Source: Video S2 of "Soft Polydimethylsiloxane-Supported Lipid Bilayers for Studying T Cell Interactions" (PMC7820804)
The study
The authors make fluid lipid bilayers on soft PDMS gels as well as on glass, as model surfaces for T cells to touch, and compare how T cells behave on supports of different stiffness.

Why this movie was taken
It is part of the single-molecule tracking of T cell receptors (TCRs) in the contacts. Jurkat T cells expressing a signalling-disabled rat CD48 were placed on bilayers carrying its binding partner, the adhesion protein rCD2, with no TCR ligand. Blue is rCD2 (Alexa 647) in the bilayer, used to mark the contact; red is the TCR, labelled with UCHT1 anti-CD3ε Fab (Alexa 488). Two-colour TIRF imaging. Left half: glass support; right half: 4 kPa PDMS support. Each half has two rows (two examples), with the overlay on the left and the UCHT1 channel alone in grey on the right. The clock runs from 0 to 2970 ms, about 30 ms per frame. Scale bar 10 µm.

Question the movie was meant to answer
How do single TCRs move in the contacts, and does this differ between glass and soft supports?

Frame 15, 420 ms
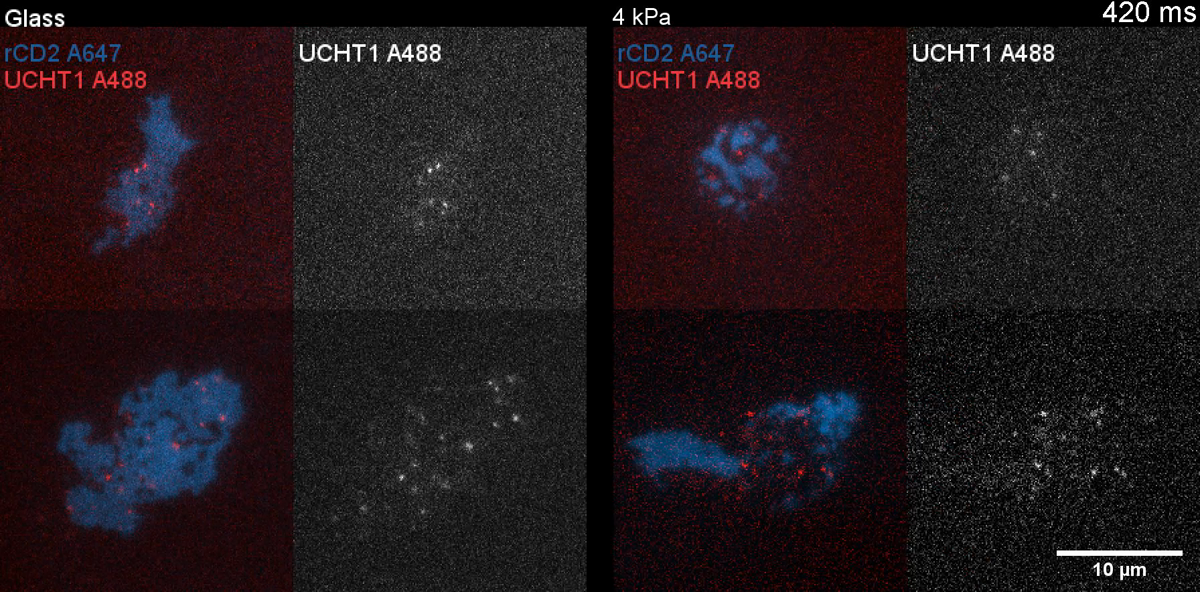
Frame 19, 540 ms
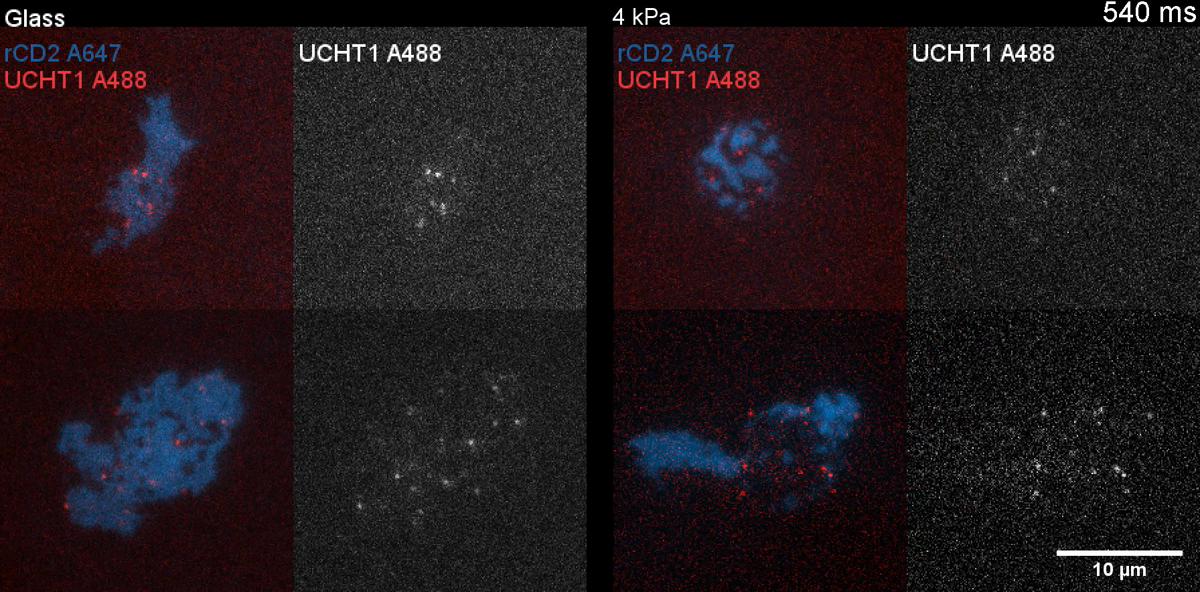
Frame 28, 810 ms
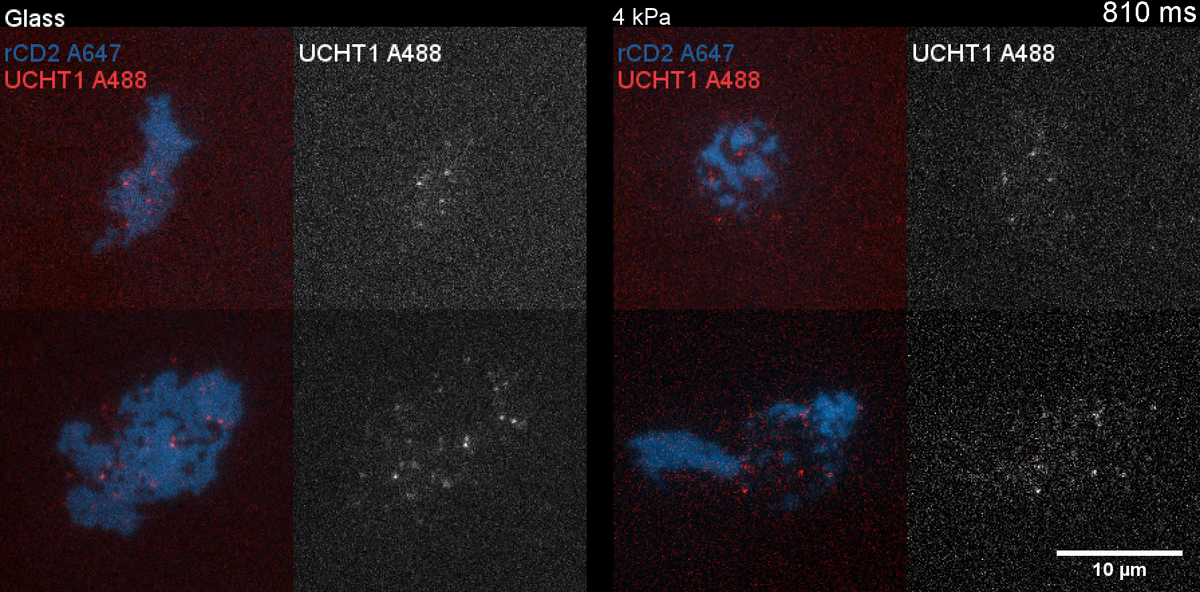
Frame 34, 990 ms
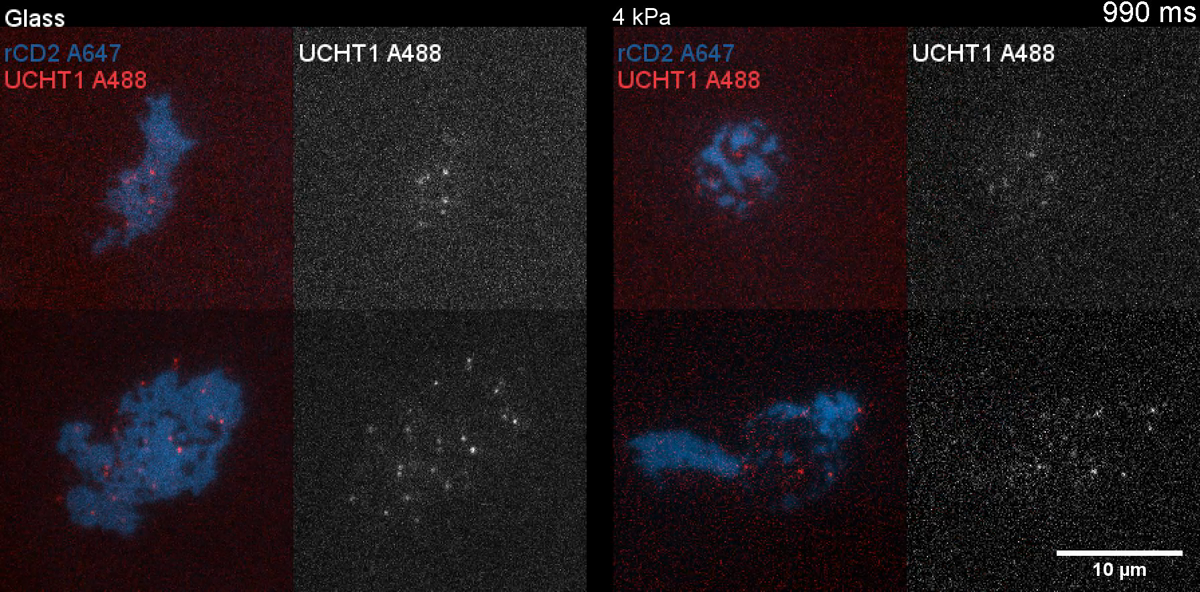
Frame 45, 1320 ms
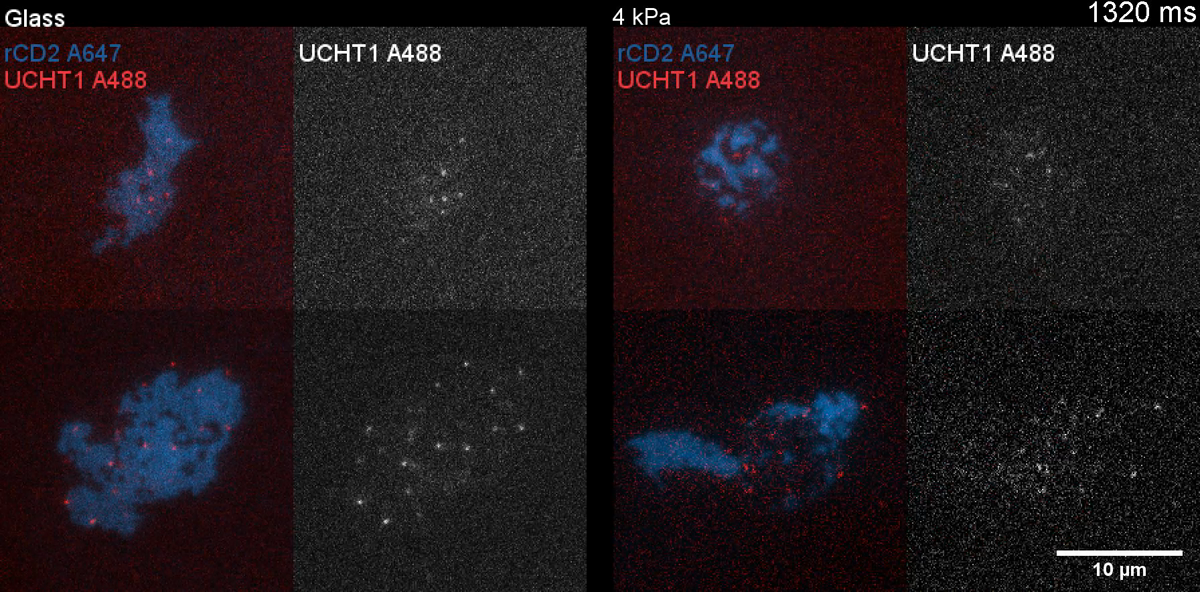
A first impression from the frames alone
A TCR-Fab-labelled object crosses the contact in one straight line at motor-like speed. Seen in frames and measured in the notes: the spot is lit at about 300 ms and travels about 4 µm along one line by about 2010 ms. It slows near 900 ms without turning back, crosses both rCD2-rich areas and gaps, then fades over several frames while neighbouring spots stay put. Established: diffusion at the TCR rate quoted in the notes covers far less and has no fixed direction, and cortical actin flow is much slower. Inference: Fab-bound TCR in an endosome moved by a microtubule motor just inside the membrane. If so, single-molecule TCR tracks in ligand-free contacts contain a minority internal, directed population that would bias mobility statistics. A labelled particle gliding in the cleft between cell and bilayer is a rival, and the path's disregard for the adhesion pattern makes it less likely.

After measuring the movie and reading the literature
One TCR-Fab spot runs straight across a contact
In one of four T cells filmed, a single spot in the channel showing labelled T cell receptors runs about 4 µm in a nearly straight line at about 2 µm per second, which looks like a motor pulling a small cargo inside the cell, although neither the cargo nor the motor was identified.

What is missing comes first. This is one event, in one of four cells and one of 26 long tracks. Nothing in the movie labels microtubules, endosomes or depth, and no drug or quench was applied, so cargo and mechanism are untested.

The movement itself is real. In the compact contact on 4 kPa gel, a spot appears at the lower margin at about 0.2 s and runs up across the contact until it fades at about 2.0 s. Its kymograph is one unbroken streak, and a tracker given no hint links it as one object over about 4.5 µm. It averages 2.25 µm/s, slows to 1.2 µm/s at frames 26-37, never moves back over five frames, and stays within 63 nm RMS of a line. Neighbours show no matching shift. None of 200,000 simulated diffusers at each of four rates, up to 1 µm²/s, did the same.

How tightly it keeps to its line limits the explanations. If something swept along a receptor with the paper's fast mobility (0.15 µm²/s), the path would be wider in every simulation. At 0.05 only 0.8% are as narrow, but at 0.03, like the paper's slow receptors, 8% are. So the line favours a track without proving one. The path crosses an rCD2-rich lobe, and neither speed nor brightness follows rCD2. The fade fits a ramp better than one or two steps, as for an object leaving the illuminated layer, though bleaching of several dyes is possible; the appearance does not separate ramp from step. Brightness lies within the range of other spots.

The best reading is a small vesicle pulled by a motor, probably along a microtubule. An autofluorescent organelle would look the same, and one neuronal receptor moves this fast within the membrane, though in bouts of about 0.1 s.

No other panel repeats it: shorter straight stretches on glass are what diffusion gives. The calcium movie opened is too slow, and cell-free lipids offer only a weak control.

The source paper fits two diffusing populations, and its tracking figure and supplement show no such run. Vesicles running on microtubules at Jurkat contacts are known, as are motile TCR vesicles, in activated cells. What remains is a single cautionary case without TCR ligand: its frame-to-frame jumps give an apparent 0.15 µm²/s, perhaps half of it localisation error, so jump analysis would not reveal it. That it biases the averages is not shown.

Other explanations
1. Autofluorescent or fluid-phase organelle (lysosome, free Fab taken up) moved by a motor: same motion, no TCR. For: 488 nm channel, no second TCR marker. Against: diffraction-sized and as bright as Fab spots, which is weak. About 20%; not excluded.
2. TCR moving directionally within the plasma membrane. Neuronal EphB2 does so at mean peak 2.5 µm/s, nocodazole-insensitive (PMC6297241). For: speed; sideways mobility compatible with slow TCR. Against: those bouts last about 0.1 s, this about 1.7 s; ramp fade. About 12%.
3. Labelled particle swept or gliding in the cleft. For: D of 0.03 or less plus drift is compatible. Against: D >= 0.05 excluded, and it crosses an rCD2-rich adhesion while neighbours show no matching shift. About 8%.
4. Surface protrusion (filopodium, retraction fibre) sliding. For: linear. Against: one punctum across the contact interior. About 5%.
5. Cortical actin flow. Against: at least ten times slower (established knowledge). About 1%.
6. Chance diffusion, mislinking, drift or splice. Against: kymograph, simulations, near-static neighbours. Under 1%.

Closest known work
Nearest: PMC5964120 (opened, passages). Jurkat VAMP7 vesicles move directionally on microtubules at the contact by TIRF-SIM. Same: cell type, near-membrane linear runs. Left as new: one such run seen with a TCR Fab, in a contact without TCR ligand, within single-molecule tracking data.
PMC5913236 (opened, passages): TCRζ vesicles tracked as motile in activated Jurkats. Differs: activated cells, confocal at roughly 10 s per frame.
PMC6763463 (opened, passages): TCRζ-GFP vesicle fusion by TIRF on activating surfaces; dynein suggested. Differs: no such run in the passages read.
PMC8488633 (opened, passages): single TCRs on CD58 bilayers; no directed centripetal movement observed. Differs: that absence, in related contacts, counts mildly against a common phenomenon.
PMC6297241 (opened, passages): surface EphB2 at about 2.5 µm/s. Same speed; differs: neurons, about 0.1 s bouts.
PMC2952625 (opened, passages): TIRF tracking of TRPM8 near the membrane, with a directed class and vesicles moving in and out of the evanescent field. Differs: cargo and cells.

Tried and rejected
- Unmasked Viterbi path locked onto the bright static spot; replaced by guided fits and an independent linker.
- Sheared-sum search for straight movers was dominated by static spots in every panel; discarded.
- 15-detection windows flagged 14 'directed' tracks on one glass cell, but 30% of Brownian tracks at D = 0.15 pass: not repeats.
- My first claim that the sideways D of 0.003 rules out any membrane object: narrowed. Drift plus D = 0.03 matches in 8% of simulations.
- Gradual appearance: not established. Gradual fade: supported.
- Speed or brightness following rCD2: no. Co-moving rCD2: untestable, since the blue layer shows no change beyond noise.
- Claim that a minority internal population would bias mobility statistics: not supported; one track, with apparent D near D1, changes little.

